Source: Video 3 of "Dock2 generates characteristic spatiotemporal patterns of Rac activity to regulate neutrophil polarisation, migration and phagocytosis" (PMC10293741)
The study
The authors use live neutrophils from the bone marrow of mice carrying a Rac activity FRET reporter, with or without the Rac activators (Rac-GEFs) Dock2, Tiam1 or Prex1/Vav1, to compare where and when Rac is active and how this relates to adhesion, migration and phagocytosis.

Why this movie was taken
It belongs to the phagocytosis experiments. It shows wild type Rac-FRET neutrophils, primed with TNFα and GM-CSF, on a glass coverslip at 37°C with 2 µm carboxylate beads opsonised with IgG, 10 beads per cell. Left panel: ratiometric TIRF-FRET image (YFP/CFP ratio), reporting Rac activity only at the basal cell surface near the glass; white/red is high, blue is low, black is background. Right panel: brightfield of the same field, taken in parallel to show cells and beads. One frame every 5 s; imaging lasted 15 min, but the file has 99 frames (about 8 min at that interval), so which part is shown is unclear. No clock or scale bar is visible in the first and last frames.

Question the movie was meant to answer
Where in the neutrophil is Rac active, and does this change over time, in the presence of IgG-coated beads?

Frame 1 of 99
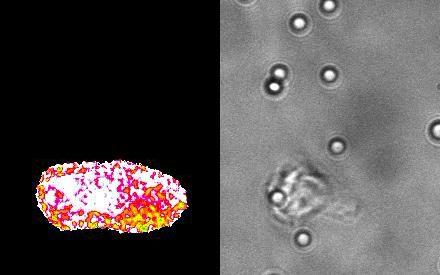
This is a single mouse neutrophil spread on glass, primed by TNFα and GM-CSF and offered IgG-coated beads. In neutrophils generally, IgG engages Fcγ receptors, whose kinase signalling recruits Rac-GEFs. These load Rac with GTP, and active Rac drives branched actin into a phagocytic cup and supports the NADPH oxidase. Rac also drives the protrusions used for spreading and crawling, so both jobs draw on the same switch. The reporter's YFP/CFP ratio rises with Rac activity, but TIRF samples only membrane near the glass, so a cup forming higher up would be missed. The test is whether basal Rac activity shifts as the cell meets beads.

The cell is already firmly adherent, with a broad, elongated footprint, and its basal Rac activity is high overall but uneven. It is strongest beneath the thick, granular cell body, where much of the ratio is at the top of the scale, and lower beneath part of the thin, flat extension on the other side. That extension could be a lamella or a trailing region; one frame cannot say. One bead sits at the body's margin, over or near the high-activity zone, but whether it is bound or engulfed is unclear. Priming and adhesion alone could explain this Rac activity. Other beads lie free nearby.

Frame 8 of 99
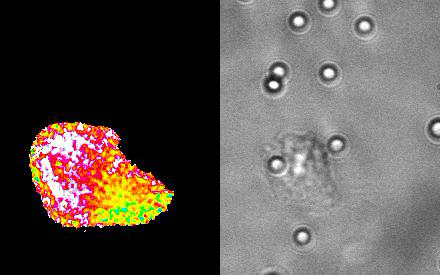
The neutrophil repolarises over about 35 s. It extends a new basal lobe sideways from its Rac-rich end, while the opposite tip pulls in slightly. That lower-Rac extension now looks more like a trailing region than a lamella. Its Rac activity falls further as the lobe grows, while high activity gathers in a crescent just inside the advancing margin. The newest membrane starts at intermediate activity and acquires high patches a few frames later, so here Rac seems to build up behind the outermost edge. Rac-driven actin assembly probably powers the spreading, with less Rac at the rear allowing contraction, though neither actin nor myosin is visible.

The bead at the body's margin travels with the cell while free beads stay nearly still, so it is bound, or possibly internalised. The lobe has also reached a second bead, where the footprint is notched. No distinct Rac hotspot marks either bead, so this shift fits migration at least as well as phagocytosis.

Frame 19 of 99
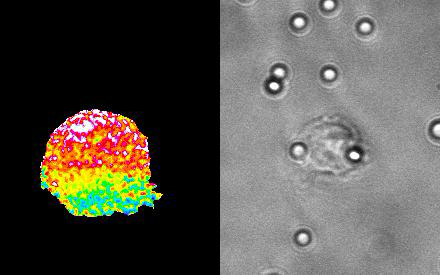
The neutrophil completes its turn over about 55 s, and its Rac gradient swings round with it. The footprint advances on the new side, fills the notch beside the second bead and becomes a compact dome. Strong Rac activity now reaches the leading margin, so the earlier lag behind the edge was not a fixed feature. The old Rac-rich flank drops from near the top of the scale and joins a low-Rac rear band. This probably reflects Rac activation shifting to the new front and GTP hydrolysis at the old one. The former tail retracts to ragged points, as if contraction were peeling adhesions off the glass.

The second bead is captured: its focus changes abruptly early on, membrane folds appear on its outer side, and it then moves with the cell body. A phagocytic cup is likely, but completed engulfment is not shown. Basal Rac shows no hotspot there, and beneath the first bead the ratio is slightly lower than around it, perhaps because the membrane is held off the glass or bead fluorescence leaks into the CFP channel. The gradient still tracks polarity better than bead contact; signalling higher on the cup would be missed.

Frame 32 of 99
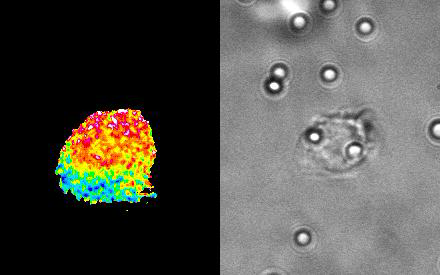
The neutrophil draws in its contact with the glass over about 65 s while apparently taking the beads further into its body. The footprint shrinks mainly at the rear and one flank, whose ragged edges and detached remnants suggest adhesions being pulled off. The front hardly advances. Its highest Rac activity first shifts along the margin toward the opposite flank, then declines to patches near the leading edge, while the retreating flank joins the deepening low-Rac rear. Weaker Rac-driven spreading and continued rear contraction could explain this compaction.

The bead at the body's edge moves inward and its focus changes midway, although the body moves much less. The other bead now also lies inside the outline, with folds at the margin beyond it. Engulfment is therefore more likely than before, though a bead lying on top of the cell remains possible. No Rac hotspot accompanies either bead; the falling basal activity could reflect reduced spreading or Rac being engaged at cups above the TIRF layer.

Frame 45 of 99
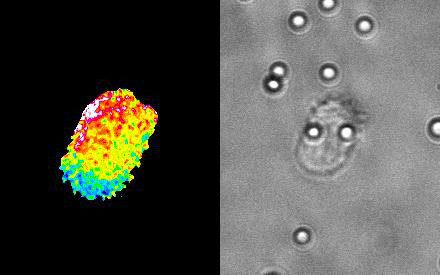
The neutrophil rebuilds a strong front over about 65 s and changes from a compact dome into an elongated, crawling shape. Basal Rac activity first rises along the whole leading margin, then concentrates at one front corner while the opposite flank drops to intermediate or low activity. Only then does the front clearly advance, while that flank draws in and its last rear attachments disappear. Local Rac-driven actin assembly probably powers the extension, with contraction narrowing the low-Rac rear. At the end, the Rac peak sits beside the furthest-advancing tip rather than at it, so the two do not match exactly.

The earlier decline in Rac was therefore temporary, which weakens the idea that cups were drawing Rac away from the base. Both beads now lie side by side well inside the outline as the front extends beyond them, favouring engulfment without proving it. Membrane folds near one bead accompany the intensifying corner, so bead signalling could contribute, but the peak lies at the margin and fits front formation better.

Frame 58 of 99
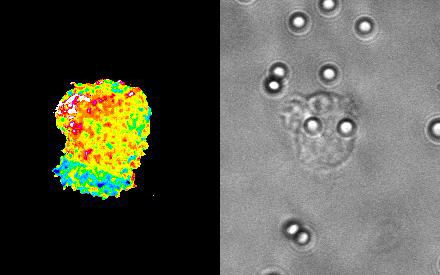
The neutrophil begins to swing its front sideways, pushing a new rounded lobe from the flank that was already Rac-rich. High Rac activity runs along that margin for about 30 s while the flank stays nearly straight. The band then breaks into patches, and only in the last 20 s or so does the flank bulge out, with strong activity returning inside the lobe. The off-axis Rac peak noted earlier thus marked where the next protrusion would form, though this order alone does not prove cause. Ruffles also shift from the opposite front corner, where basal Rac falls, to the new lobe, probably as actin assembly moves with Rac.

The low-Rac rear stays attached and barely advances, so the cell widens more than it crawls. Both beads move slightly forward within the outline. The nearer one looks less sharply focused, perhaps from a change in height, but basal Rac is not raised at either bead and, if anything, dips slightly beneath them. The shift again fits repolarisation better than a basal phagocytic signal.

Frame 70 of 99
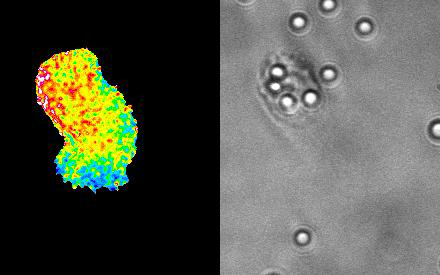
The neutrophil turns its side lobe into a new leading end and crawls over a pair of free beads. The lobe reaches the pair after about 20-30 s, then surrounds it; the thick body follows mainly in the last 20 s, with the two earlier beads moving with it. This is further evidence that the cell holds those two, probably inside. The new pair barely moves but changes focus, so cups may be forming, though the cell may simply lie over or beneath the beads.

High Rac activity was already in this lobe before the visible contact. It then becomes a narrow band along the lobe's outer flank, beside the tip, with no ring or spot at the beads. Basal Rac still tracks polarity, although bead contact could help sustain it.

The abandoned opposite corner retracts as its flank joins the low-Rac zone. The rear stays anchored, so the cell stretches and a thin tail trails behind the body, probably because its adhesions release more slowly than the front advances.

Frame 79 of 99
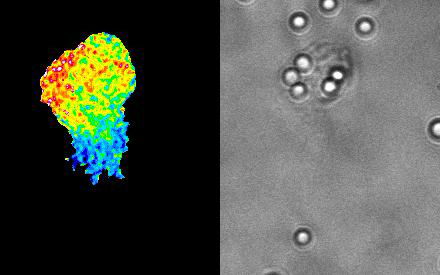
The neutrophil turns again, away from its Rac-rich flank, and appears to capture a fifth bead. Over the first 15 s or so, its basal membrane fills the concave opposite flank and reaches that formerly free bead, which soon shifts, loses its sharp ring and moves with the body. The pair met earlier now travels too, so those beads are also bound; clustering of all five favours uptake without proving closed phagosomes.

This time the Rac peak does not predict the turn. It strengthens along the old flank until about 25-30 s, then weakens as the thick body and ruffles leave. The new lobe forms where Rac was low to intermediate and later gains a few high patches, but no ring around the bead. Fcγ receptor signalling could have helped attract the protrusion, although modest Rac activity or actin assembly above the TIRF layer might suffice.

Low Rac meanwhile spreads through the narrowing rear, whose ragged adhesions still lag behind the body.

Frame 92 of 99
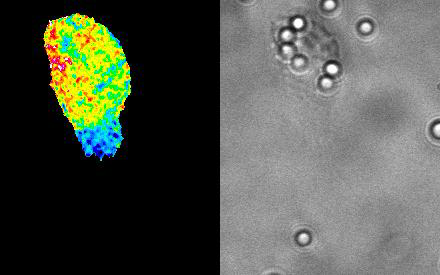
The neutrophil abandons its sideways turn, crawls forward along a straighter axis and reaches a sixth bead. Basal Rac activity fades along the old Rac-rich flank over the first 30 s, leaving a mostly intermediate front. It then rebounds as the notch ahead of that flank fills, forming a narrow marginal band that later breaks into patches. The front was already creeping forward during the dip, so net advance does not need the strongest basal Rac activity.

The rebound coincides with the footprint reaching the sixth bead, so Fcγ receptor signalling could contribute. However, the activity follows the margin well beyond the bead and is not raised at it. The footprint spreads past this bead and its focus starts to change, but it has barely moved, so capture is not yet clear. Three held beads move forward late with the thick body while two lag, so the cargo shifts within or on the cell. A low-ratio patch lies beneath forward beads and travels up with them, so it is probably linked to the beads: they may hold the membrane off the glass, or their fluorescence may leak into the CFP channel, though a local fall in Rac activity is possible.

Meanwhile the low-Rac tail shortens, shedding a remnant that disappears, consistent with contraction releasing adhesions.

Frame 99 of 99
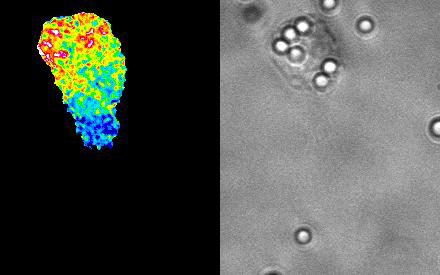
The neutrophil sharpens its front-rear polarity and pushes out one front corner, while its overall advance is slight. Basal Rac activity strengthens at this corner as it bulges over the first 10-15 s. High patches then spread across the front as the Rac-rich band along the flank shortens. Mainly from about 15 s, low Rac extends forward from the tail into the cell body, probably as GTP hydrolysis outpaces activation there. The opposite flank draws in slightly and the ragged tail shortens, consistent with rear contraction.

The foremost bead, probably the sixth, now shifts back toward the cell body relative to free beads, favouring binding over mere touch. The rearmost bead of the forward group moves up within about 10 s and another shifts toward the bulging corner, gathering four beads at the front, while the two lagging beads barely move. High-Rac patches lie around this group, so Fcγ receptor signalling could contribute, but none outlines a bead. One bead beside the corner instead sits over a clear low-ratio spot, strongest in the first 20 s, which may reflect poor membrane contact or bead fluorescence as much as Rac itself.

Across the movie, basal Rac repeatedly redistributes with changing polarity, without a clear rise at the beads; cups above the TIRF layer remain untested.

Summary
This primed neutrophil crawls and collects IgG-coated beads while repeatedly moving its zone of basal Rac activity (times assume 5 s per frame). At 0 s Rac is high beneath most of the footprint. By 90 s the cell has turned, with high Rac at the new front, low Rac at the ragged rear and a second bead captured. The footprint then compacts and Rac dips by about 155 s, before a strong front returns by 220 s. A Rac-rich flank becomes a side lobe by 285 s and surrounds a bead pair by 345 s. Another turn adds a fifth bead by 390 s, and a sixth joins the cluster by 490 s, when the cell is elongated with a low-Rac tail. From other work, Rac-GTP drives branched actin assembly, which probably powers these protrusions, while contraction probably retracts the rear. Bead co-movement shows binding and makes uptake likely, but closed phagosomes are not shown.

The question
The movie answers this partly. At the basal surface, Rac is most active at or just inside the leading margin, or along a flank, and lowest in the rear. The pattern clearly changes over time: it is broadly high in frame 1, sharply graded in frame 19, concentrated in a side lobe in frame 58, along an outer flank in frame 79 and at one front corner in frame 99. It follows polarity, though imperfectly at turns; the bead-free chemotaxing neutrophil in the paper's Movie 2 also has a front-high, rear-low pattern, so beads are not needed for it. No high-Rac ring or spot marks a bead, even as captures accumulate. Instead the ratio tends to be lower beneath several beads, most clearly under one front bead in frames 93-96. This may come from raised membrane or bead fluorescence entering the CFP channel, so it cannot be read simply as low Rac. TIRF cannot see cups higher up, and one cell without a matched bead-free control cannot separate phagocytic signalling from migration.

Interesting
1. Peak Rac does not always mark the next protrusion. It preceded the side lobe around 285 s, but the 390 s turn started where Rac was low to intermediate. Overall, Rac along the edge matches where the edge advanced over the previous half-minute (correlation about 0.5) better than where it advances next (about 0.3). Rac may stabilise fronts as well as start them. In neutrophil-like HL-60 cells, local negative feedback on Rac at the front helps cells reorient (PMC10553818), which could explain why a Rac-rich flank is abandoned. I am moderately sure of the mismatch and unsure of the cause. Test: combine edge tracking with an actin marker, and activate Rac locally with light.

2. Overall basal Rac appears to fall from frame 1 to frame 99, mostly in the first 100-150 s, as the low-Rac rear deepens. Bead-free wild-type cells in the paper's other two movies also lose ratio over time, so this need not mean that Rac is drawn to cups. Settling after adhesion or unequal bleaching of CFP and YFP could explain it. I am fairly sure the ratio falls, but not that Rac activity does. Test: bleaching controls, matched primed cells without beads and a Rac-insensitive reporter.

3. The cell keeps crawling while carrying beads, which stay in the thick body and front rather than the thin tail. Cargo may be held and rearranged by actin flow or crowding. I am confident in the co-movement but not the mechanism. Test: 3D imaging with a membrane label, an inside/outside bead stain and myosin inhibition; non-fluorescent beads would also show whether the low ratio beneath them is real.

